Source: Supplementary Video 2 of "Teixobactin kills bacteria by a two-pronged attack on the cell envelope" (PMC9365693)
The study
The authors examine how teixobactin, an antibiotic that targets the bacterial cell-wall precursor lipid II, acts at the membrane, using solid-state NMR, microscopy, bacterial assays and simulations.

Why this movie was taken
To follow in real time the surface of an artificial membrane exposed to the drug. No cells are present. The sample is a supported bilayer of the phospholipid DOPC with 1% lipid II on mica, in buffer, with 1 µM teixobactin. It is imaged in liquid by high-speed atomic force microscopy (tapping mode). There is no fluorescent marker: colour reports surface height, with brighter yellow higher and dark brown or black lower. Images were minimally corrected for tilt, drift and contrast, so the colour of the same level may not be constant between frames. Single panel; 2 frames per second; printed clock 0.0 to 216.5 s. Times are generally given relative to teixobactin addition, but this is not stated specifically for this movie. Scale bar 100 nm.

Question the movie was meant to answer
Does the topography of the lipid II-containing membrane change in the presence of teixobactin, and if so how, where and when?

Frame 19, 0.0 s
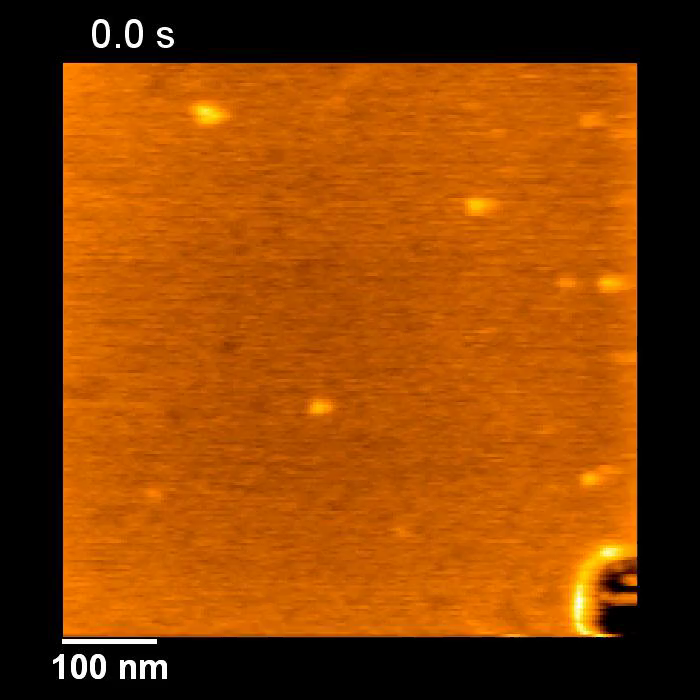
The film follows a cell-free mimic of the bacterial membrane just after the drug goes in: an opening caption announces 1 µM teixobactin before the clock starts. A bilayer of DOPC rests on mica, with about one lipid in a hundred being lipid II. DOPC is fluid at room temperature, so both lipids should diffuse freely, far too fast for the scanning tip to resolve single molecules. In bacteria, lipid II carries a peptidoglycan building block across the membrane, its sugar-peptide headgroup anchored by a pyrophosphate and a long polyprenyl tail. In other work, teixobactin analogues bind the pyrophosphate-sugar region and line up with lipid II into fibre-like β-sheets in DOPC [PMC7275090], blocking wall synthesis. With no enzymes or wall here, any change in surface height must come from drug, lipids and their assembly.

At this point the bilayer is almost entirely flat and continuous across roughly 600 nm, which fits lipid II still being mostly dispersed. A few isolated raised spots, roughly 15-30 nm wide, stand above it. They need not contain drug: a companion recording of the same kind of bilayer shows similar spots before teixobactin is added, so they may be lipid aggregates or adsorbed material. At one corner the bilayer is interrupted by a deep pit, probably a defect exposing mica. Its raised rim may be material gathered at the bilayer edge, or partly tip overshoot at the steep step. No extended assembly is clearly evident yet.

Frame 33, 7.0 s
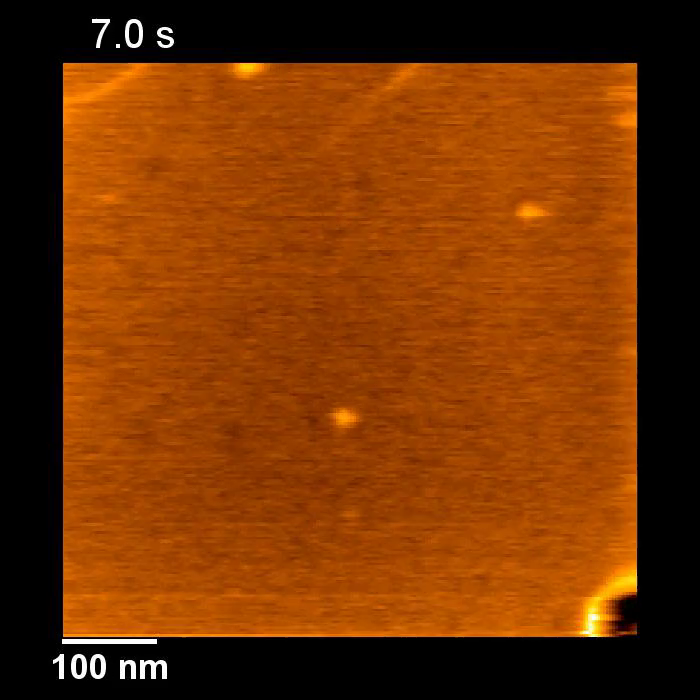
The first elongated assembly is becoming recognisable. A faint, nearly straight ridge, barely discernible at the start and clear from about 3.5 s, enters the bilayer from its upper border and shows a little over 100 nm of its length by 7.0 s. A second ridge now crosses the nearby corner, but the view shifted by about 100 nm after 6.0 s, so it may have formed outside the field. The ridges are probably early teixobactin–lipid II fibrils: in a fluid membrane, bound complexes can diffuse together and join end to end, which favours lines over round patches. Height alone cannot confirm their composition.

The broken membrane also carries tall material. Between 4.5 and 6.0 s the opposite drift brings in a broad block standing well above the bilayer, joined to the far side of the pit; it leaves again with the later shift. It could be a lipid aggregate or vesicle caught at the bilayer edge, and its changing visible width follows the drift rather than growth.

The isolated spots stay compact, and none visibly elongates into a ridge. Their spacing changes by tens of nanometres, but the uneven drift accounts for much of this. The pit does not clearly widen.

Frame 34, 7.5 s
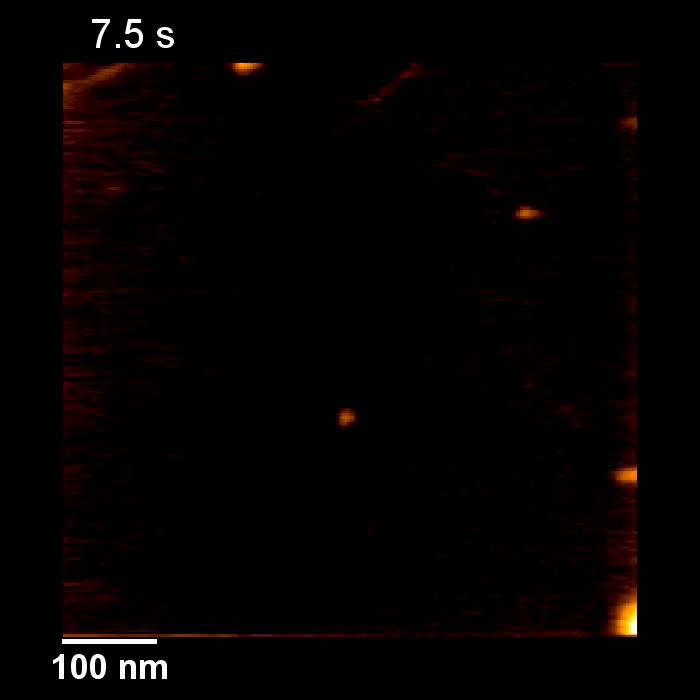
The broken edge of the membrane has almost slid out of view; nothing shows that it sealed. A tall strip now occupies the corner where the pit was, and it is most simply the pit's raised rim with the low interior beyond the border. The spots in the middle of the bilayer moved about 105 nm between 6.0 and 7.0 s and now hold still, while the pit edge near the last scan lines lagged and is only now completing a similar shift. The same uneven drift explains the raised spot at the border above it: a spot on those scan lines lay about 110 nm farther inside at 6.0 s, so it need not be newly adsorbed.

The surrounding bilayer looks almost black because the height display was rescaled, not because it collapsed. The ridge's faint lower end falls below that threshold, so its shorter visible length is not evidence of disassembly. Its more elevated part keeps its place and direction, which supports a real, stable assembly, probably drug-bound lipid II.

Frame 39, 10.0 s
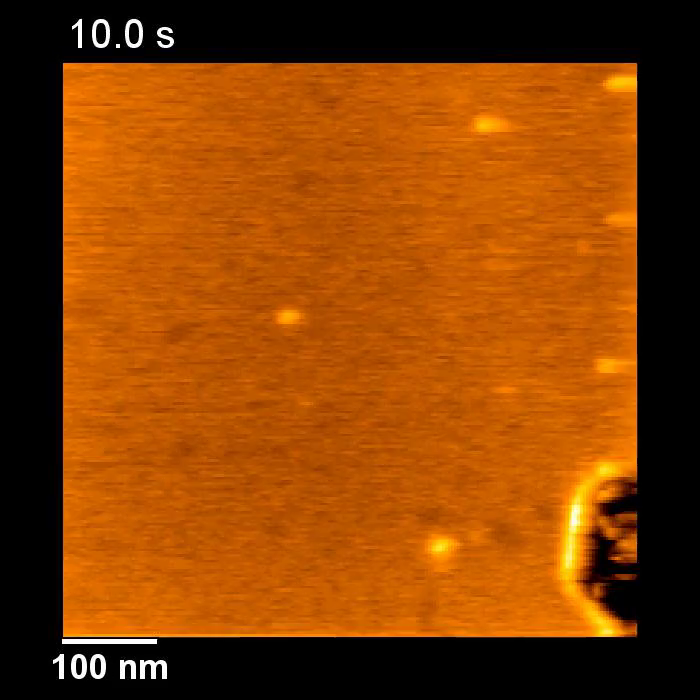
The membrane stays broken at the corner: drift of the view has brought back a deep hollow with a raised rim, which at 8.5-9.5 s was visible only as a tall strip along the border. The bilayer also looks intermediate in height again once the hollow is included, which fits a rescaled display rather than thickening. The interior is uneven, perhaps mica with residual lipid or drug aggregates, so bare substrate remains unproven, as does any widening.

Both ridges left the field as everything moved upward by about 100 nm, so their absence says nothing about disassembly. The tall spot nearest the pit entered with the same drift rather than forming here. The traceable spots stay compact and separate, so I see no fibril growing from them. Their spacing shifts by tens of nanometres, but part of the movement is uneven scan drift, so diffusion is uncertain.

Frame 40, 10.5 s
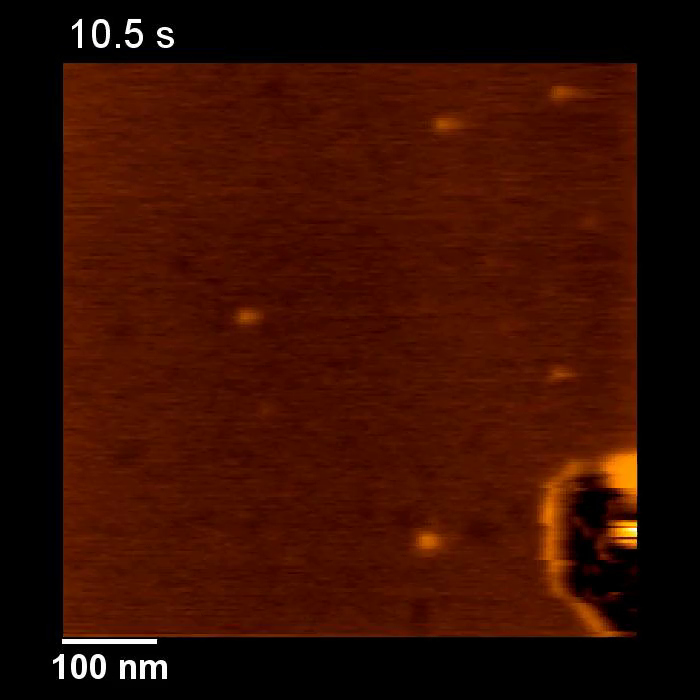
The membrane shows no clear new assembly over this half-second, and the field has mostly drifted to expose more of its broken edge. The raised spots and the pit rim all shift the same way, by about 45 nm in the upper bilayer but only 15-25 nm near the pit. That graded shift fits drift during a line-by-line scan, so it argues against independent diffusion of the spots over this step. The spots stay compact, with no fibril growing from them.

Tall material stands at the pit's upper margin and inside it. The block at the margin sits about 75 nm from the near rim, as the tall block did at 4.5-6.0 s, so it is probably the same object brought back by drift rather than newly gathered. It could be a lipid or drug-lipid aggregate at the bilayer edge. The streaks along scan lines inside the pit suggest other material that is loosely held or poorly tracked by the tip. The bilayer darkens because this tall material stretches the height scale, so neither membrane thinning nor pit widening is shown.

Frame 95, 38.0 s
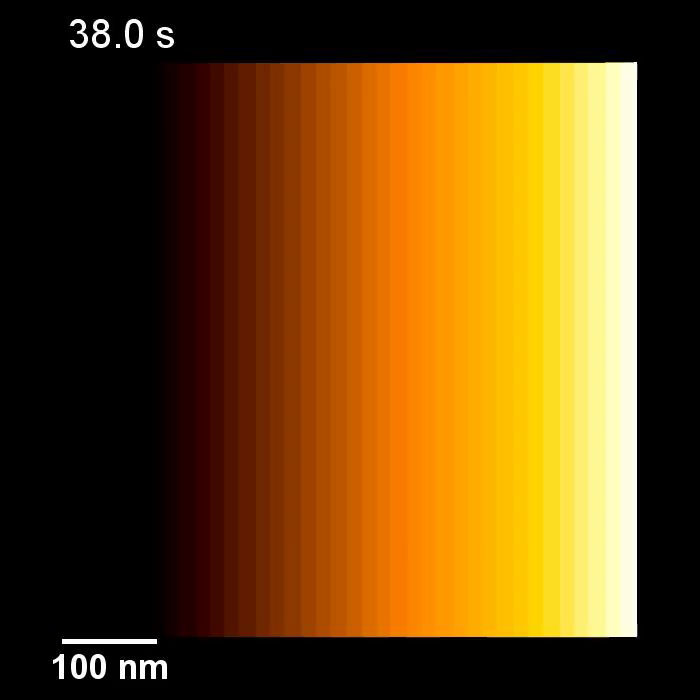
The membrane state at 38.0 s is unknown: the image is a featureless height ramp, identical on every scan line, probably a lost or corrupted scan, so it shows neither tilting nor membrane loss. The loss was progressive: bands across whole scan lines begin at about 35 s, and the pit is last faintly visible at 37.0 s.

Up to 36.5 s, the bilayer remains flat without visible fibril growth, and its broken edge neither clearly widens nor seals. The raised spot beside the pit stays almost fixed relative to that edge, as if pinned, perhaps to the mica. Several spots farther away rearrange by tens of nanometres. Two neighbours on nearly the same scan lines narrow their spacing from about 125 to 80 nm between 15.0 and 19.5 s, if their identities are tracked correctly. Graded drift would not do that, so I underrated independent mobility at 10.5 s. These spots may be small lipid or drug–lipid II clusters diffusing, or weakly adsorbed material; similar spots move about on such bilayers before any drug, as a companion recording shows. Their encounters have produced no lasting elongated assembly. Material inside the pit still changes shape irregularly, which fits loose attachment or poor tip tracking.

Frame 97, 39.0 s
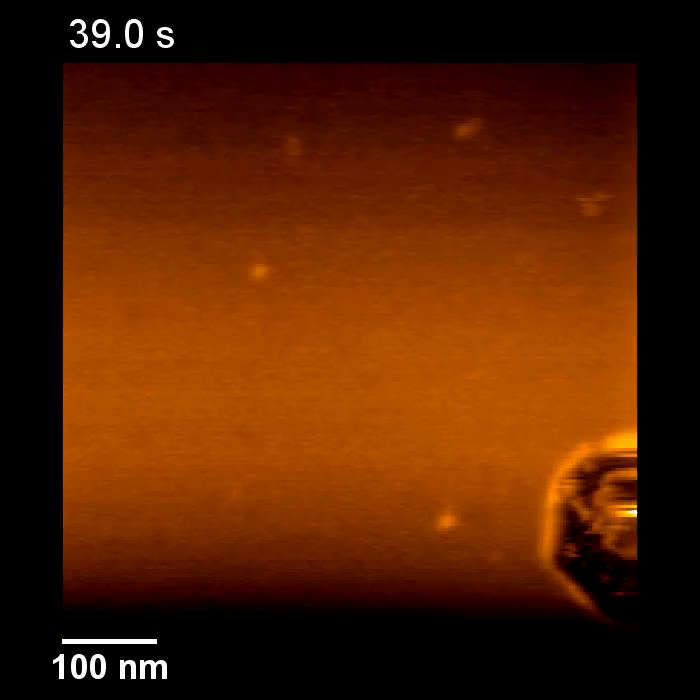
The membrane came through the interruption without visible large-scale damage: at 39.0 s the bilayer is again continuous around the same kind of broken edge, with no fibrils in the readable area; the far strip along the last scan lines is too dark to judge. Its return supports reading the blank scans as loss of the surface signal. At 38.5 s a full-width height step with no membrane features preceded recovery, as expected if the tip lost and regained the surface. The broad shading across the bilayer probably reflects that settling rather than thick and thin lipid domains.

About five spots, some 20-30 nm wide, remain compact and well separated. The one roughly 100 nm from the pit edge, which I thought was pinned, and one in mid-bilayer lie within about 15 nm of their places just before the gap, so both the bilayer and these spots held position. The others cannot be matched as securely. The pit still holds tall, streaky material. Whatever the spots contain, they have not joined into visible lines here, though the earlier ridges may lie outside this field.

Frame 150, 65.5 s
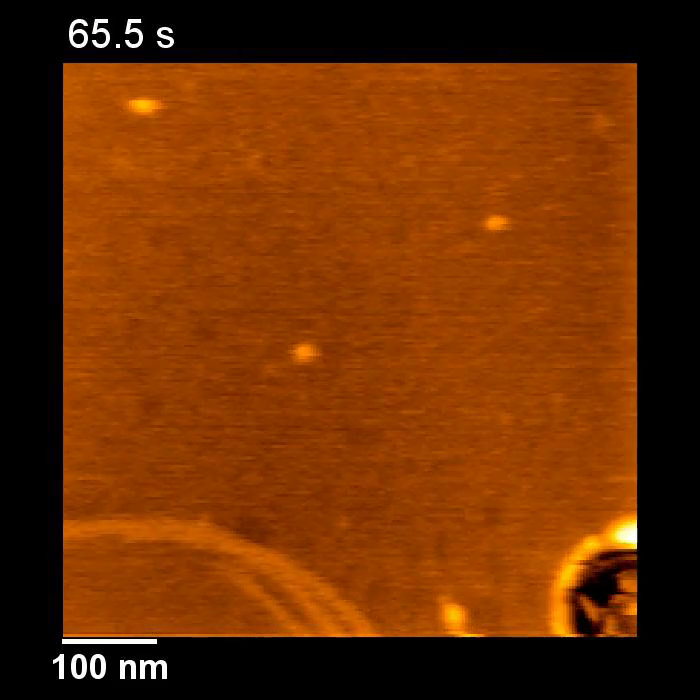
A bundle of curved fibrils is now spreading across the intact membrane, probably teixobactin–lipid II strands aligned side by side. It entered the field: no fibril is visible in the corner at 39.5 or 40.0 s, and its edge first shows there at 40.5 s. Its crest then moved inward by roughly 110 nm by 50.5 s, about 10 nm/s, while the pit and the spots around it stayed nearly fixed, so this was not drift. A shift of view at 51-52 s then carried everything down about 100 nm. From 52.0 to 65.5 s, with pit and nearby spot again almost fixed, the crest advanced a further 70 nm or so, at about half the earlier pace.

Both ends lie outside the field, so it may be lengthening and bowing outward, or sliding sideways through fluid lipid. Separate strands show along its flank by 65.5 s, but several were visible at 48.0 s, so newly added strands are unproven.

The persistent larger spots barely move after 52.0 s and none visibly feeds the bundle, suggesting it gathers complexes too small or fast to image. The pit does not clearly widen.

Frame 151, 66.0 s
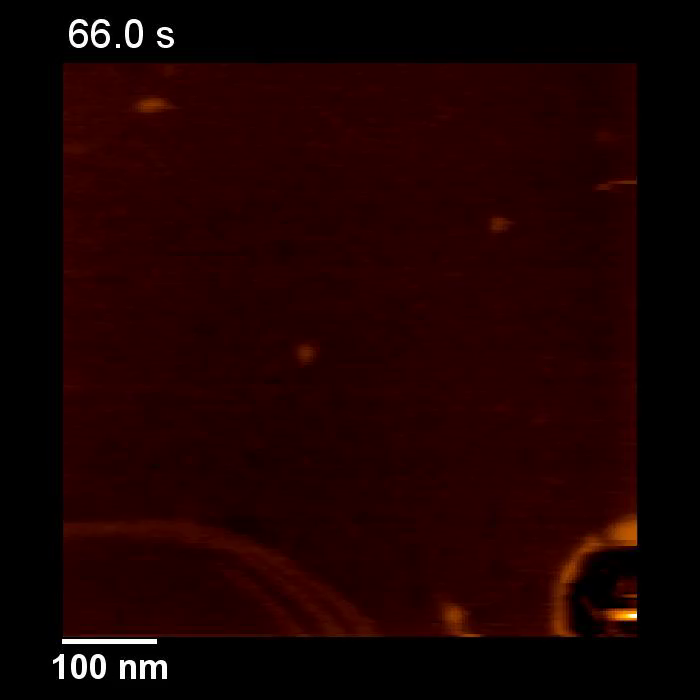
The fibril bundle and surrounding bilayer show no resolvable change over this half-second. The bundle's crest and flanking strands keep their place relative to the pit and the spot beside it. At the roughly 5 nm/s average I inferred from 52.0 to 65.5 s, the crest would move only 2-3 nm, so this pause is compatible with continued slow spreading and does not show that assembly has stopped. The strands also hold their spacing, as expected if they are laterally associated rather than diffusing separately.

The membrane has not thinned: a very tall streak inside the pit, probably loose material disturbed or poorly tracked by the tip, stretches the height scale and darkens everything else.

The compact spots persist, with shifts of about 10 nm or less, too small to establish diffusion. A thin streak at the border away from the bundle occupies only a few scan lines, so it is more likely a mobile particle or tip disturbance than a new fibril.

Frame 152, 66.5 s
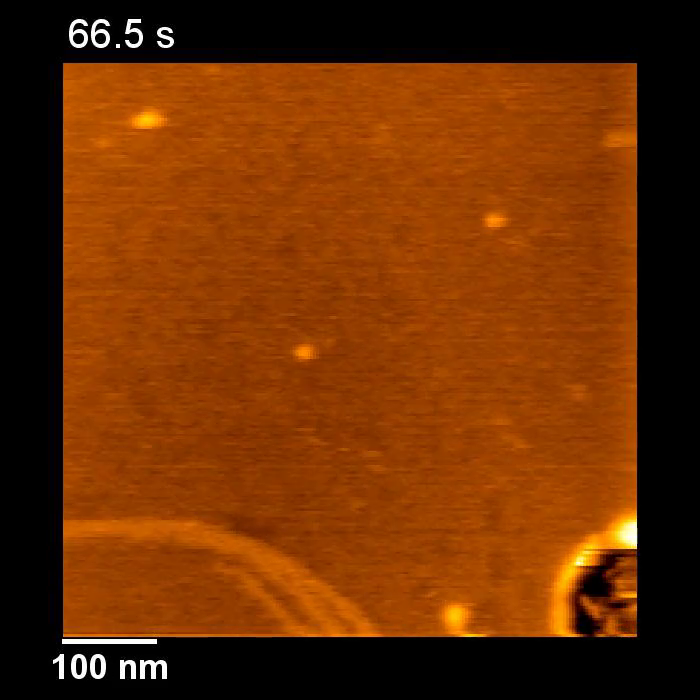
The fibril bundle holds its place while at least one compact cluster appears to wander independently on the fluid bilayer. The spot farthest from the pit shifts about 17 nm, mostly toward the bundle's side of the field, while the other two spots on the open bilayer move only about 2-7 nm, slightly the opposite way. A fainter feature on an intermediate scan line barely shifts along that direction, so graded drift explains this poorly. That strengthens the case for independent mobility, though one step cannot prove diffusion. If it is a drug–lipid II cluster, such a step is far slower than for a single lipid, as expected for a larger assembly, perhaps dragging on the mica.

The bundle's crest and strands show no resolvable advance, and no spot joins them. The thin border streak has vanished, supporting a transient particle or tip disturbance over a fibril. The pit's tall streak is also gone, which restores the height scale; its contents rearrange, but its edge does not widen.

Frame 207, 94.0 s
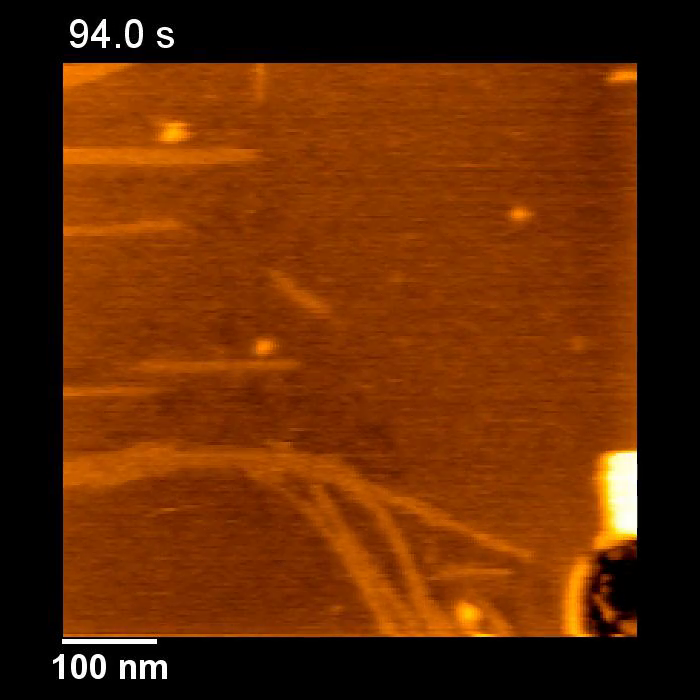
The membrane has passed from one spreading bundle to fibrils appearing at many sites, as expected if drug–lipid II complexes now nucleate throughout the bilayer. Far from the bundle, a faint patch at 71.0 s becomes a line that swings through most orientations by 74.5 s, is about 100 nm long at 75.5 s and about 150 nm at 83.0 s; half a second later what is probably the same fibril lies some 150 nm away. Another starts as a streak of about 40 nm between bundle and pit at 81.5 s and lengthens to about 95 nm by 87.5 s, far from any spot. Such free tumbling and sliding fit slender strands floating in fluid lipid, though their later alignment with the scan lines may be partly imposed by the tip. Others at the border may have moved in.

The bundle's crest advances roughly 70 nm by 85.0 s, then stalls while its strands splay apart. The fibril near the pit is continuous with it by 94.0 s, so I was too narrow in suggesting that it gathers only unresolved complexes: preformed fibrils probably join too.

One fibril, already about 100 nm long when first clear at 80.0 s, keeps one end on a compact spot for about 9 s. The pair swing and shift together by some 75 nm; after release the spot moves part of the way back, intact. That shows attachment, but seeding is unproven. Tall material at the pit's upper margin extends by about 50 nm along the border after 91 s; the pit itself does not clearly widen.

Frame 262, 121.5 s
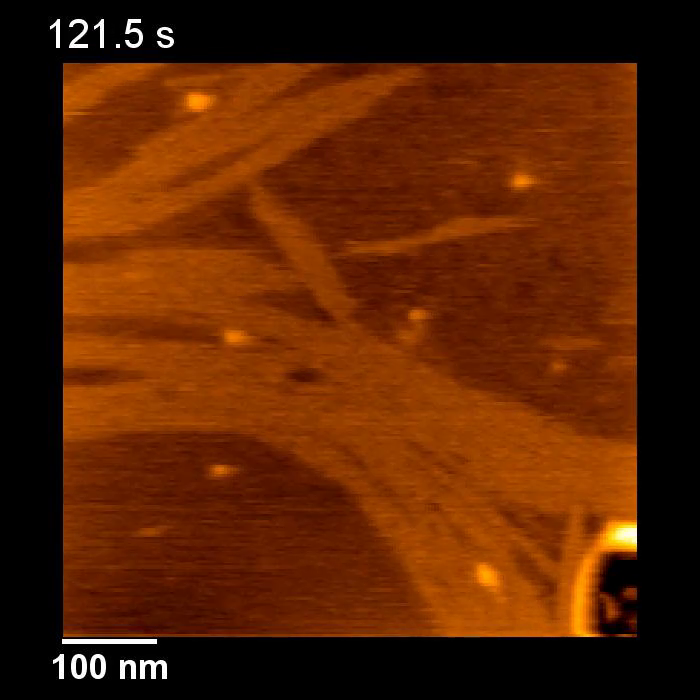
The fibrils are now joining side by side into broad sheets, probably because teixobactin–lipid II strands have lateral contacts as well as lengthwise ones. The step is abrupt: between 97.5 and 98.5 s strands some 300 nm long in total come to span the open bilayer to the pit region, where none was visible. The tall block at the pit margin drops back by more than half in the same second, perhaps displaced by them. By 103.0 s these strands have merged with the main bundle. Afterwards the strands widen and the gaps between them close, leaving slits and a small hole by 121.5 s, and assembly covers roughly 45% of the field. The merged area keeps a similar height to its strands, suggesting sideways growth rather than stacking.

A second group swings oblique to the scan lines as it thickens, weakening my idea that the tip imposed its alignment. A new fibril is absent at 116.5 s and already about 165 nm long at 117.0 s, touching no sheet. It was probably preformed, arriving from the solution or sliding in too fast to image, because the fibrils whose lengthening can be followed grew far more slowly.

The sheets cover far more than 1% of this field, so they probably draw lipid II from beyond it, incorporate DOPC, or both. Compact spots persist even when surrounded by sheet, so they are not obvious building blocks. The pit does not clearly widen.

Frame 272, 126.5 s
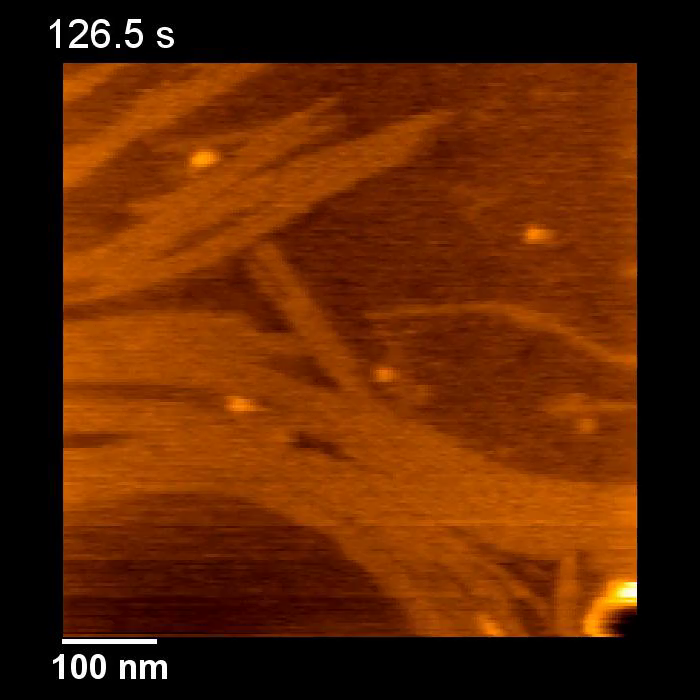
Fibrils are still lengthening on the open bilayer while the joined sheets stay adjustable. The thin fibril, about 200 nm long at 121.5 s, swings and arches with one end nearly fixed. Most of its visible gain, roughly 80 nm, comes between 123.0 and 124.0 s at the far end. By 125.0 s it runs out of the field, so its full length is unknown. Such a jump could be rapid addition of teixobactin–lipid II complexes or end-to-end joining with an unseen fibril. Its bending fits a thin strand in fluid lipid; the thicker bundles keep straighter or more stable courses, as lateral contacts should stiffen them.

I made gap closure sound too one-way: slits near the pit open and shift, and the small hole lengthens into a slit, so strands probably still slide or separate locally.

A compact spot in the fibril-free bay wanders tens of nanometres, while one within the bundle barely moves, suggesting that sheets restrict motion but leave fluid membrane between them. The final downward shift is drift; it hides most of the pit.

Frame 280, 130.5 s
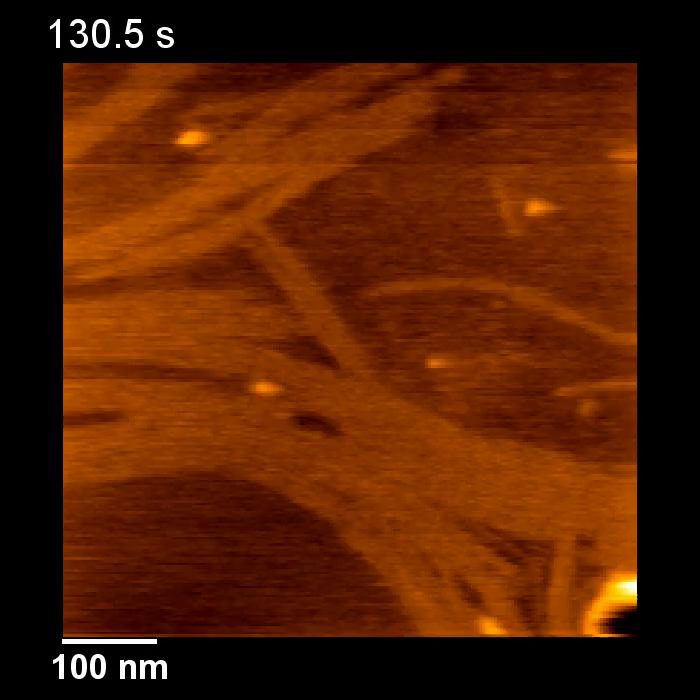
The fibrils keep adding length while the lipid channels between them still allow movement. In the upper bundle, the shorter strand abruptly gains about 75 nm between 129.0 and 130.0 s and now runs alongside its longer neighbour. Such a step fits lateral contacts guiding end-to-end joining, or sliding, of a preformed teixobactin–lipid II fibril better than gradual addition of single complexes, though the joining itself is unseen. A short fibril of about 60 nm also becomes clear beside, but apparently not touching, a compact spot on open bilayer. A faint patch was already nearby, so it may have grown or settled there.

The cluster in the bay between sheet and thin fibril is repeatedly broken into fragments across scan lines, probably because it moves during a scan; it ends about 55 nm away. I overstated the confinement of the spot within the bundle: it advances nearly 30 nm at the end of a lengthening slit, so it probably follows a fluid or loosely joined seam. The pit does not clearly widen.

